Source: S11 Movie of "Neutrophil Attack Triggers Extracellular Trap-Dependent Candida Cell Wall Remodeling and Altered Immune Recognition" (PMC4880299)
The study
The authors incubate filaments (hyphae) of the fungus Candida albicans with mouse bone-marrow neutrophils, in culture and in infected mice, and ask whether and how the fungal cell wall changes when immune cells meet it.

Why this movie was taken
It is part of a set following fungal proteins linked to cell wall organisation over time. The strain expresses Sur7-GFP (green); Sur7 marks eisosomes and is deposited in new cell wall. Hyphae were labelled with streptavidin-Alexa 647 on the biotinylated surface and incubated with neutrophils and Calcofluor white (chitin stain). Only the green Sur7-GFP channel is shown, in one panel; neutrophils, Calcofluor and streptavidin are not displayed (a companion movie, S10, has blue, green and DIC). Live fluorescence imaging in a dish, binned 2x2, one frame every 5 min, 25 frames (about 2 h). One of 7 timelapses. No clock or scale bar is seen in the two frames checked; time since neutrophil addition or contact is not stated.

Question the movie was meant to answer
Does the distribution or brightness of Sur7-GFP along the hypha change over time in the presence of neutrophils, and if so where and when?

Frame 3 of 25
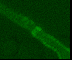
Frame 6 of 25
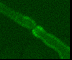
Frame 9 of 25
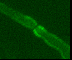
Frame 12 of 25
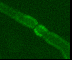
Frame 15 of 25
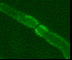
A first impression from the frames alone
Sur7 builds up on both sides of one junction, first in the lower cell and later in the upper. Frames show the lower cell's end forming a bright collar by about frames 6 to 10, while the upper cell's end brightens more slowly and becomes a clear arc by about frames 13 to 18. Side walls between and beyond do not rise in parallel. Sur7 is known to sit in largely immobile eisosomes, so local insertion is more likely than migration. Inference: the stimulus could be shared across the junction, relayed from one compartment to the next, or part of a septum-linked programme that runs at a different pace in each cell. An ordinary maturation programme without immune cells is not excluded.

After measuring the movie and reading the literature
Sur7 gathers beside one junction at two speeds
At one junction in one Candida filament with neutrophils beside it, a membrane protein gathers on both sides from the first usable frames, levelling off on one side after about 30 to 35 minutes while still building on the other for an hour longer, whereas the chitin stain keeps a steady ratio between the two sides.

What cannot be tested comes first: this is one junction in one filament, with no neutrophil-free Sur7 movie, no z-stack and no known attack time. S10 shows the same field, so it explains but does not repeat.

A Candida hypha with neutrophils beside it gathers the membrane protein Sur7 on both sides of a constricted junction. I straightened the hypha and summed the signal across its width. Relative to the lower cell's shaft, the lower collar rises from 1.26 to 1.91 between frames 2 and 8 and then stays level; the upper end climbs from 0.81 to about 1.5 by frame 18. Fitted constants are about 12 and 62 minutes, but these depend on the normaliser and fail with rising denominators. What is robust is the divergence: with no normaliser and stable focus, the upper-to-collar ratio still rises after frame 10, the upper slope exceeds the collar's in 12 of 12 analysis variants, and both halves of the hypha agree.

Two parts of the first reading fail. The upper side does not start later: both sides rise from frame 2, and chitin stain already marks both in frame 1, so the order of true onset is unseen. And the upper cell brightens broadly, not only at its end; only the lower shaft stays nearly flat.

In the companion movie, neutrophils lie against the lower cell until about frame 6, then the lower-left ones lose their round outline. The chitin stain's ratio between sides shows no upward trend after frame 10, while Sur7's does. Dye loading and unstable blue scaling weaken that contrast. Bleed-through is unlikely because the septum is bright in blue and dark in green.

I favour a shared repair response at an already marked junction that the two compartments carry out at different speeds. That contact sets the faster speed is untested, and the touched lower shaft does not enrich. Ordinary septum maturation remains possible: an eisosome protein sits at Neurospora septa, though one junction without chitin deposition in Fig 6H shows no evident Sur7 gain. Early blur may exaggerate the slow rise.

The source paper already reports Sur7 recruitment, early and coincident with chitin, without a time axis; a review repeats it. The two PDFs supplied do not show Sur7. I found no comparison of the two flanks in print. This is a modest refinement of a known event. The useful next test is many junctions with and without neutrophils, imaged in three dimensions from before contact.

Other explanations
1. Ordinary septum-linked maturation without neutrophils (about 18%). For: eisosomal LSP-1 is enriched at septa of mature Neurospora hyphae; no control movie. Against: 1 example constricted junction with a faint chitin line in Fig 6H shows no evident Sur7 gain, and pooled no-neutrophil intensity equals non-chitin sites, though these are not junction measurements.
2. Focus or drift as main cause of the slow upper rise (about 12%). For: upper cell blurred f1-5, focal shift f6-8, drift about 6 px. Against: difference persists f10-25 in 12 of 12 variants and in both halves; upper rim/centre contrast is 1.75 at f7 and 1.64 at f25.
3. True relay from lower to upper compartment (about 10%). For: neutrophils lie on the lower cell; upper side slower. Against: no lag in visible onset, chitin on both sides in f1; a relay completed before f1 cannot be excluded.
4. Calcofluor bleed-through into green (about 3%). Against: septum bright in blue and dark in green; ratios diverge.
5. Display scaling or bleaching (about 2%): the early brightness jump is real, but upper/collar ratios are within-frame.

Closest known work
Nearest: PMC4880299 (source, passages and figures opened): Sur7 recruitment to chitin sites after neutrophil attack. Left as new: the unequal time courses on two flanks of one junction, with a steady chitin ratio (1 junction).
PMC5753163 (opened): review repeating that Sur7 is recruited to attack sites and that eisosomes are immobile; no junction kinetics.
PMC9964885 (opened): eisosomal LSP-1 at Neurospora septa; no attack, no two-sided time course.
PMC12135512 (opened): Candida PI(4,5)P2 patches tied to cytokinesis and caspofungin; not Sur7 flanks.
PMC4557417 (opened): class I chitin synthases at Candida septa; dead apical compartment stain stops at the septum; no Sur7.
PMC13232526 (opened): Pef1 at septa, tips and drug-disrupted membrane; not Sur7 kinetics.
PMC11482207 (opened): compartment-specific swelling in macrophages; no Sur7.
PMC5519613, PMC10023807 (abstracts only): compartment independence and septal plugging in Aspergillus.

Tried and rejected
Delayed visible onset in the upper cell (rejected). Defocus as sole cause. Calcofluor bleed-through. One contact-facing half driving the result (both halves agree). Robust absolute time constants (not upheld under upper-far or total normalisation; only the late divergence is robust). S10 as a repeat (same field); S9 as a test (different protein, coarser). Nine literature searches returned no paper on Sur7 or eisosome kinetics on two sides of a septum under attack. First half-time script failed and was replaced (then 24).

